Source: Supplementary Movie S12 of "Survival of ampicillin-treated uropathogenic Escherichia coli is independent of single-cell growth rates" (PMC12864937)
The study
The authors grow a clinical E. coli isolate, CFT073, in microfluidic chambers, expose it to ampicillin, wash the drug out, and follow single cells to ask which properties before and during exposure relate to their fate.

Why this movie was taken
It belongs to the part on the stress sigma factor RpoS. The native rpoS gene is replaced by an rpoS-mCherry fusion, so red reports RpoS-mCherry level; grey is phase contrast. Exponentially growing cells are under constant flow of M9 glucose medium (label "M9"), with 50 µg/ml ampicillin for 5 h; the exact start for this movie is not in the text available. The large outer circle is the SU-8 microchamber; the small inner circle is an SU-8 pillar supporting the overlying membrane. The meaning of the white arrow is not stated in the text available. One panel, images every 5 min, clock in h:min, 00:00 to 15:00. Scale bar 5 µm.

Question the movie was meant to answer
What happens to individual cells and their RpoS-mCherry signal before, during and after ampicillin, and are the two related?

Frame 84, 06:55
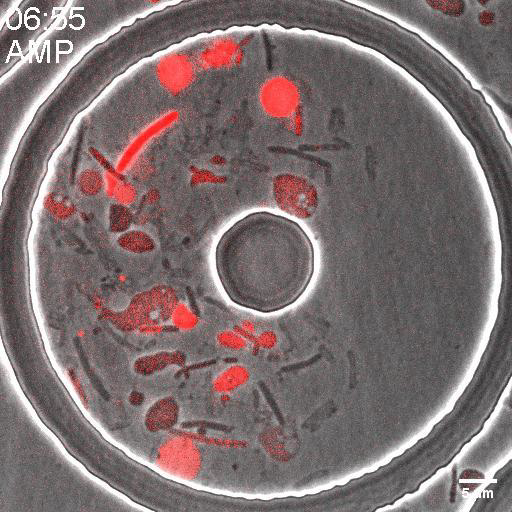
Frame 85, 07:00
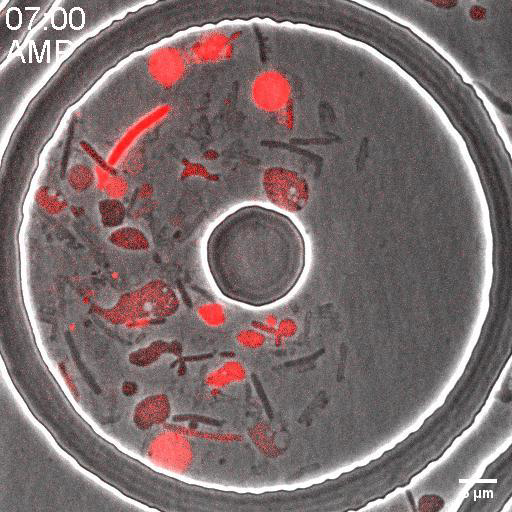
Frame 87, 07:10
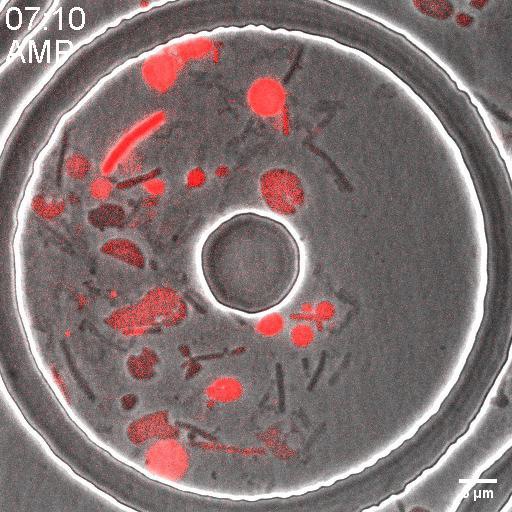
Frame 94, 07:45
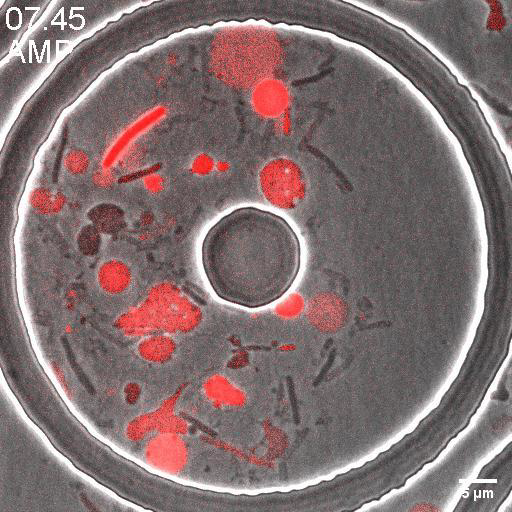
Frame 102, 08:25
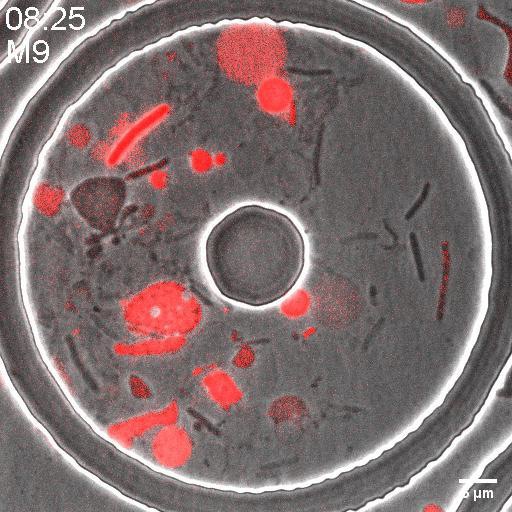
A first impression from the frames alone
The only lineage seen to regrow is founded by a small piece of a wall-deficient cell, not by an intact rod. Seen: a dim body buds beside a dim rod at about 05:40 and becomes lobed from about 07:15. By 08:25 its second lobe has become a clump of dense bodies 1-2 µm across. The main part swells to about 10 µm and empties by 09:00. The clump puts out a rod-width process from about 09:15 and is a colony of 80-100 rods by 12:00. Established: wall-deficient E. coli can return to rods after a beta-lactam is removed. Inference: survival here ran through loss of shape and fragmentation, so this persister was a damaged cell that rebuilt itself, not a spared dormant rod.

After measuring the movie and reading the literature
Surviving colony grew from a misshapen cell's fragment
After ampicillin, the one colony that refilled this chamber grew from a small piece of a swollen, misshapen cell whose main body burst, which is a survival route the paper itself and an earlier study already describe.

The first reader is right about this chamber: 1 of 1 regrowing lineage came from a piece of a misshapen cell. Two things remain untested. Nothing in the movie marks the cell wall, so wall deficiency is inferred from shape, and the 5-min interval does not show which pieces were viable.

During ampicillin, a small dark body appears at about 05:40 beside a dim rod and enlarges as that rod fades. It goes from about 1 to 12 µm² by 07:10, still in drug, which does not look like dormancy. It gains a second lobe from 07:15-07:25. The legend puts washout at 08:05. The lobe is smooth at 08:15, lumpy at 08:20 and a clump at 08:25. The main part swells on and bursts between 08:55 and 09:00, when its red signal drops from 24.0 to 7.6 display units. The clump survives, puts out a short process at 09:00-09:15, releases rods by 09:20-09:50, and passes through branched cells before normal rods dominate. About 80-100 rods are present at 12:00. The intact dark rods followed did not regrow, and the cells right of the pillar spread from the colony front. No hidden or arriving rod was seen at the founder site.

The route appears in 3 of 5 other movies: S13, S14 and one lineage of S6. Against any rule, another S6 lineage regrows from two rods that stayed rods, S1 from an intact rod and S8 from a small non-growing cell.

It is not new. The source paper says that some survivors regrew 'after fragmenting from an amoeboid L-form shape' and that certain fragments of giant amoeboid forms produce normal rods. Fig 5a shows this chamber at three times, and Fig 6a shows the S14 chamber with irregular regrowing cells. Umetani and colleagues reported in 2025 that rods emerge from body parts left behind by L-form-like E. coli in M9 with ampicillin. Reversion of E. coli L-forms after drug removal is also established.

I tested one possible addition, that break-up follows washout promptly. It does not hold: separation came after about 15-35 min in S14, 50 min in S6 with small bits earlier, and 90-180 min in S13. What is left is an unremarked example of a reported route. The finding is real, correctly interpreted for this lineage, and already in print.

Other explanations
1) Intact rod hidden under the lobed cell: about 0.04. For: small dark debris lies nearby. Against: the lobe is smooth in phase at 07:25-08:15 with no rod visible inside, and the clump takes the lobe's place as it disappears.
2) Rod delivered by flow: about 0.02. For: loose rods do move in this chamber at about 08:05 and 11:45. Against: no arrival is seen, and the first rods extend from the clump.
3) A walled but deformed cell rather than a wall-deficient one: about 0.2, as a qualification that leaves the lineage unchanged. For: no wall stain. Against: smooth changeable outline, swelling to about 10 µm and sudden emptying.
4) Focus, stage-shift or splice artefact: under 0.02. One blurred frame (86), identity kept across it.

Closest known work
Nearest: PMC12074638 (Umetani et al., eLife 2025; opened, passages read). E. coli in microchambers with ampicillin; in M9, L-form-like cells crawl, detach and leave body parts behind, and 'rod-shaped and normally growing progeny cells emerged from these detached cell bodies' (also Video 10). Same phenomenon, drug class and medium type; differs in lab strains, dose and device.
PMC12864937 (source; opened): states the finding in this UPEC strain.
PMC7991099 (opened, passages): E. coli L-forms revert to rods after wall inhibitors are removed in 0.7 µm spaces, not at 1.1 µm; differs in hypertonic anaerobic medium.
PMC6763468 (opened, passages): UTI E. coli switch to L-form under fosfomycin and back; differs in drug and osmoprotection.
Left as new: only that this S12 lineage is an unremarked example, with its step times.

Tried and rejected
A prompt break-up 10-20 min after washout as a general rule: rejected by the timing in S6 and S13. Label-pixel detection of the medium change: too noisy, legend times used. Scale-bar bounding box of 45 px: replaced by the row measurement of 38 px. Colony doubling-time fit of 76 min: discarded, mask includes debris and is cropped. A second regrowing lineage right of the pillar: rejected, continuous with the colony front. The dense sister fragment as a founder: rejected, it stays the same size to about 11:25 and then breaks up.

